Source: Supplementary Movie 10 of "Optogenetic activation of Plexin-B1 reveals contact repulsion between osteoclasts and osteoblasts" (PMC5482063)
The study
The authors build a light-controlled version of the receptor Plexin-B1, called optoPlexin, and use it to study how Plexin-B1 signalling acts on cell behaviour. OptoPlexin joins the light-sensitive protein Cry2, a fluorescent protein and the intracellular part of Plexin-B1. It is expressed with CIB1-CAAX, a membrane-anchored partner that Cry2 is known to bind in blue light.

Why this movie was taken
It is part of testing the tool in COS-7 cells. One cell is shown in two panels: left, mCherry-optoPlexin; right, mVenus-PDZ-RhoGEF (PRG), an activator of RhoA. Imaging is TIRF, which mainly detects fluorescence within about 200 nm of the coverslip, so it gauges protein at or near the basal membrane. Colours code intensity from purple (low) to red (high), with scales of 1-8 (left) and 1-5 (right). The clock (min:s) runs from -01:40 to 01:40, about 10 s per frame. Blue light (440 nm, 50 ms pulses every 10 s, whole cell) presumably starts at 00:00. Scale bar length is not stated for the movie (10 µm in the related figure).

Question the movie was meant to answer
Does the amount or distribution of optoPlexin and PRG near the basal membrane change with blue light, and how do the two compare over time?

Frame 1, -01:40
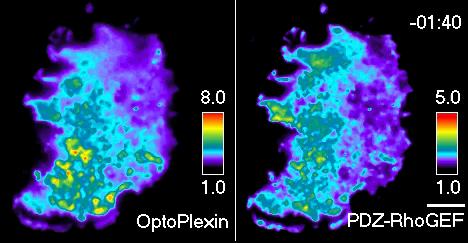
This COS-7 cell carries a light-controlled version of Plexin-B1, a receptor normally switched on by the ligand Sema4D. In other work, B-family plexins bind PRG stably, and switching the receptor on lets PRG activate RhoA (PMC4138210); bringing PRG's catalytic domain to the membrane raises contractile force (PMC5309899). OptoPlexin keeps the intracellular part of the receptor but lacks its own membrane anchor. Blue light should make its Cry2 bind CIB1-CAAX at the plasma membrane. The experiment asks whether optoPlexin then accumulates there and whether PRG comes with it, at once or after a delay.

The cell is still in its pre-stimulation state, yet both proteins already give signal near the basal membrane. They share a broad pattern, richer on the side with pointed protrusions and sparse on the opposite side. OptoPlexin peaks in patches toward one end of the cell, whereas PRG is more even and also enriched in the protrusions. This baseline probably includes cytosolic protein within TIRF range, so closer contact with the coverslip could produce much of the shared pattern. Some PRG may also sit at the membrane or cortical actin independently of optoPlexin. Overlap alone therefore does not show binding, and the differing scales rule out comparing amounts; the test is how each protein changes from this baseline.

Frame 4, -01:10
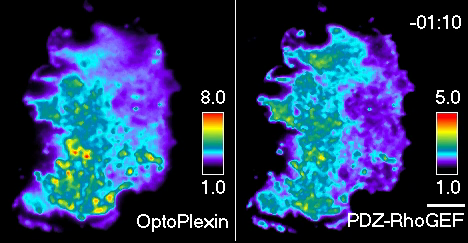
Before blue light, the cell keeps both proteins in nearly the same distribution, with only small local changes and no cell-wide recruitment. Most optoPlexin patches stay in place for 30 s, so they probably mark persistent features such as membrane folds, close contacts or pre-existing clusters rather than freely diffusing protein.

The cell is not static: the thin protrusions along its ragged side reshape, and optoPlexin and PRG both rise modestly in the central region behind them. A small spot near the opposite margin also brightens in both panels, while PRG dims slightly in one pointed protrusion. Paired rises without the stimulus fit the basal membrane moving closer to the coverslip or cytoplasm shifting into TIRF range, though a little light-independent binding between the two proteins is possible. These drifts set the bar: a light response should be larger, more widespread and timed to the pulses.

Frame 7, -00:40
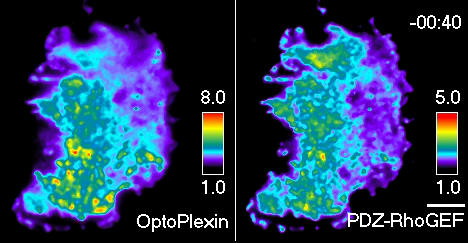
The cell holds its unstimulated distribution: most optoPlexin patches persist in place for another 30 s, and both proteins only creep up across the basal membrane, by about 2%. Slow settling onto the coverslip or slight light-independent binding could explain a creep shared by both. It is small enough to leave a usable baseline before the pulses begin.

The edge stays active. The broad pointed protrusion on the ragged side narrows toward its tip, and the thin arched process above it breaks into separate spots of PRG signal, probably because parts of it lift out of TIRF range or retract. Actin turnover and adhesion remodelling would explain this without optoPlexin activation.

PRG builds gradually in the lobe at the upper end of the cell, where optoPlexin rises only slightly and stays far below its own peak patches. PRG can therefore gather without matching optoPlexin enrichment, perhaps through thicker cytoplasm, closer membrane contact or its own cortical binding. This weakens the idea that optoPlexin binding accounts for PRG's baseline pattern, although the different scales make small differences hard to judge.

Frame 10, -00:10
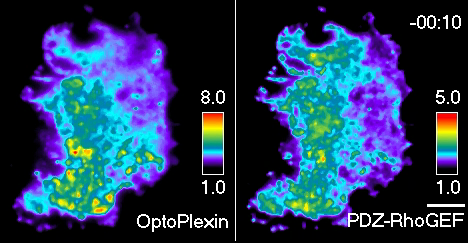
The cell reaches its last unstimulated frame with no cell-wide rise in either protein, and optoPlexin's brightest patches are still in place. PRG's earlier build-up in the upper lobe has partly reversed, so it was probably a fluctuation rather than steady recruitment.

The ragged edge keeps remodelling. Both proteins fall in the broad pointed protrusion as it shrinks, while PRG rises modestly in the cell body behind it, where optoPlexin changes little. Cytoplasm draining back from a retracting protrusion could contribute, but PRG's separate rise might also reflect its own cortical binding. Small elongated PRG patches sharpen along the margin below the protrusion; they may be adhesions or actin bundles, which these markers cannot identify.

The thin arched process stays broken into a few small spots, which fits retraction or lasting lift from the coverslip. Beside it, the upper lobe extends a thin rim downward until it meets the cell body and encloses a narrow, weakly labelled gap, most clearly outlined by PRG. The edge is thus withdrawing in one place and spreading in another before any light. PRG's baseline therefore varies locally by itself, so a light response must exceed this variation.

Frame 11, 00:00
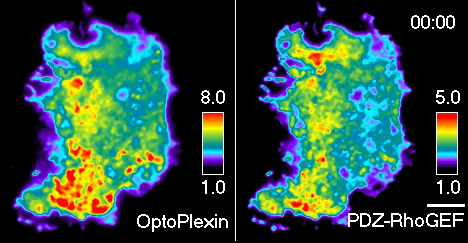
The cell now recruits optoPlexin to its basal membrane, and PRG rises with it in the same frame. OptoPlexin climbs almost everywhere, including the previously sparse side: its mean signal jumps by about 40% and PRG's by about 25%, well beyond the earlier drifts. Blue light probably switched Cry2 to bind CIB1-CAAX, capturing cytosolic optoPlexin within seconds; the first pulse must have preceded this image.

PRG's simultaneous rise suggests that it arrives already bound to optoPlexin or binds it almost at once; 10 s sampling cannot separate these. A sudden focus shift or cell-wide settling could raise both signals, but the largely unchanged outline and the timing favour recruitment. In a companion movie from the same paper, wild-type signal also jumps at light onset while a cell labelled D393A stays flat, which fits a light-driven step.

The old optoPlexin patches intensify in place, so they may be sites with more membrane or CIB1-CAAX in TIRF range. PRG peaks strongly in the upper lobe, where optoPlexin's level is only moderate, although its gain there equals that in its old patches. Recruitment therefore matches between the proteins there better than the levels suggest, because PRG was already relatively rich in that lobe. A small round area on the sparser side, already low before light, stays low in both, perhaps membrane lifted off the coverslip. No contraction is visible yet.

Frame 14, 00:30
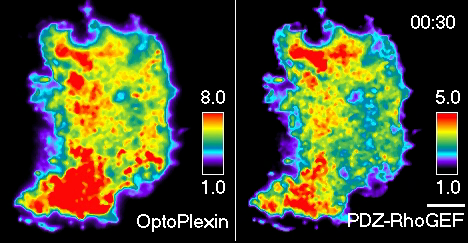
The cell completes most of its recruitment within about 10 s of the 00:00 image, then both proteins rise only slightly and nearly level off by 00:30. The approach to a plateau probably means that the free cytosolic optoPlexin, or the available CIB1-CAAX, is running low. In other work the Cry2-CIB1 bond forms within 10 s and comes apart over about 5 min (PMC5309899), so pulses every 10 s should hold optoPlexin at the membrane. In the brightest patches the signal exceeds the display scale, which would hide further gain.

PRG keeps pace with optoPlexin, with no visible lag at this sampling, as expected if PRG binds the recruited tail quickly or arrives with it. Both proteins keep climbing in the upper lobe, where optoPlexin now also peaks. On the sparser side PRG gains at least as much as in the cell body behind the ragged edge, so both proteins become more evenly spread, as expected if membrane capture now outweighs the uneven cytosolic baseline. The small round low area persists in both.

On the ragged side, the last spots of the arched process disappear and the thin loops beside the broad protrusion draw in to blunt stubs, but such remodelling predates the light. The main outline holds, so contraction is not yet evident.

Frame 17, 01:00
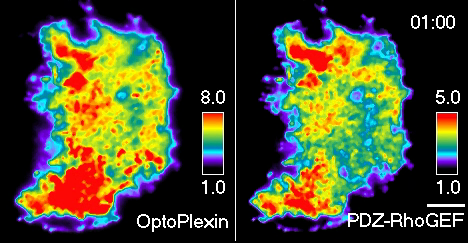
The cell now holds both proteins near the basal membrane at an almost steady level. OptoPlexin gains only slightly in the central region, and PRG shows small local gains and losses without a cell-wide trend. The plateau probably means binding and release balance while each pulse renews active Cry2, although signal above the display scale could hide further gain. PRG shows no general loss, so there is no sign of it dissociating across the cell while optoPlexin stays.

PRG still redistributes locally. It strengthens in the patch just below the upper lobe, where optoPlexin's patch also grows, but thins at the inner end of the lower patch while optoPlexin there remains high. Local membrane height, cortical binding or limited PRG could explain that mismatch.

Beneath the lower lobe, separate faint fragments join into a continuous thin optoPlexin margin, while PRG there stays fainter and more broken. The edge may be spreading or settling there. The main outline holds, so any RhoA activation has not yet produced visible contraction.

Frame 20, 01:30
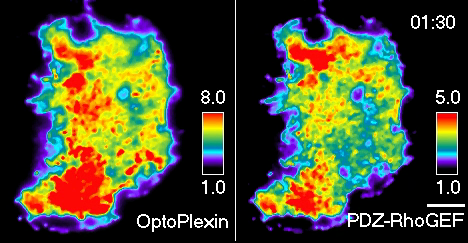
The cell keeps optoPlexin and PRG near its basal membrane at a plateau, with no cell-wide loss of either after 90 s of pulses. Repeated pulses probably keep replacing Cry2-CIB1 bonds that come apart, while most PRG stays with the recruited receptor tail. Locally the two diverge: the PRG patch just below the upper lobe loses most of its gain, and PRG at the inner end of the lower patch thins further, while optoPlexin stays high in both. PRG may be limited or held partly by other cortical sites, though optoPlexin there is too near the top of its scale to show small losses.

The clearest steady change is the small round low area on the sparser side, which widens and deepens, most plainly for PRG. Because both proteins are low there, the basal membrane is probably lifting, or a vesicle or vacuole is excluding cytoplasm, rather than PRG alone dissociating.

The thin margin beneath the lower lobe persists, continuous in optoPlexin and fragmented in PRG, while the lobe's tip draws in slightly. Along the ragged side, PRG now outlines sharper folds and points. RhoA-driven tension could contribute, but this edge remodelled before the light, and the cell shows no clear overall contraction.

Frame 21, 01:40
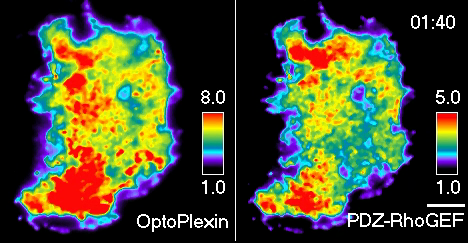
The cell ends the movie with optoPlexin and PRG still held near the basal membrane. Neither shows a general loss over these 10 s beyond about 1%, and optoPlexin's patches stay in place, so the balance of capture and release probably continues under the pulses.

The round low area keeps widening slightly. In PRG its core now merges with a neighbouring low spot, part of a weak band running down the sparser side. OptoPlexin is reduced along that band too, by about a sixth of its flanking level against about a fifth for PRG. A shared dip of similar size fits local membrane lifting better than selective loss of PRG, though differing backgrounds leave room for a small extra PRG deficit. The ragged margin shifts only slightly, with no overall contraction.

Across the movie, PRG rises with optoPlexin at light onset and stays with it over most of the cell, fitting rapid co-recruitment by the receptor tail. These images do not report RhoA activity, nor, without a cell lacking PRG binding, prove that the tail carries PRG there.

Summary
OptoPlexin carries the intracellular part of Plexin-B1 without its own membrane anchor. Blue light should make its Cry2 bind CIB1-CAAX at the plasma membrane, where the receptor tail can bind PRG, an activator of RhoA. From -01:40 to -00:10 the COS-7 cell kept an uneven baseline of both proteins that crept up by only 5-7%, while its ragged edge remodelled. By 00:00 both had risen across most of the basal membrane, including the previously sparse side, so the first pulse probably preceded that image. Where the display was not saturated, both had made just over half of their rise by 00:00 and about 90% by 00:10, and were levelling off by 00:30. From 01:00 to 01:40 both stayed high under repeated pulses, probably because capture balanced release, although the brightest patches exceeded the display scale. PRG stayed with optoPlexin over most of the cell but thinned slowly at the inner end of the lower patch while optoPlexin remained high there. The main outline held, with no clear overall contraction. Protrusions on the ragged side shortened and reshaped, but this began before the light.

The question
Yes. Both proteins increase near the basal membrane at light onset, optoPlexin by at least 1.7-fold and PRG by about 1.4-fold in mean displayed signal, and PRG follows optoPlexin with no lag visible at 10 s sampling. Frames -00:10 and 00:00 show the change, 00:30 and 01:00 the approach to a plateau, and 01:40 its persistence. Distribution changes too: optoPlexin intensifies in its old patches, but both proteins fill the sparse side, where PRG gains at least as much as in the body behind the ragged edge. Both therefore become more even and match each other better in space. A companion movie in which a cell labelled D393A shows no rise at light onset supports a light-driven step over drift. The movie answers clearly that both rise together in this cell, but only partly how their amounts compare, because the scales differ and bright areas saturate. Direct binding, reversibility and RhoA activation remain untested, and one cell cannot show how general this is.

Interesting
First, a small round area on the sparser side is low in both proteins before light, stays low and enlarges late, more deeply in PRG. The membrane may be lifting, or a vacuole may exclude cytoplasm. I am confident that it persists, but unsure of the cause. A membrane marker imaged together with interference reflection would test this.

Second, optoPlexin's patches exist before light and intensify in place, whereas PRG is relatively richer in the upper lobe both before and after, although both proteins rise there on the same time course. PRG also thins later in part of the lower patch. The optoPlexin patches may hold more membrane or CIB1-CAAX, and PRG may have additional cortical binding or be limited. I am moderately confident of the mismatch in level. Tagged CIB1-CAAX, a membrane marker and an optoPlexin lacking the PRG-binding motif would separate these explanations.

Third, PRG remains high for 100 s without clear overall contraction. RhoA output may be slow, local or opposed by strong adhesion. Slow output is plausible: in a companion movie from the same paper, a locally illuminated protrusion narrows only after about two minutes and has largely withdrawn by 05:40. I am confident of the shape, but not of the reason. A RhoA biosensor, longer imaging and traction measurements would test it.

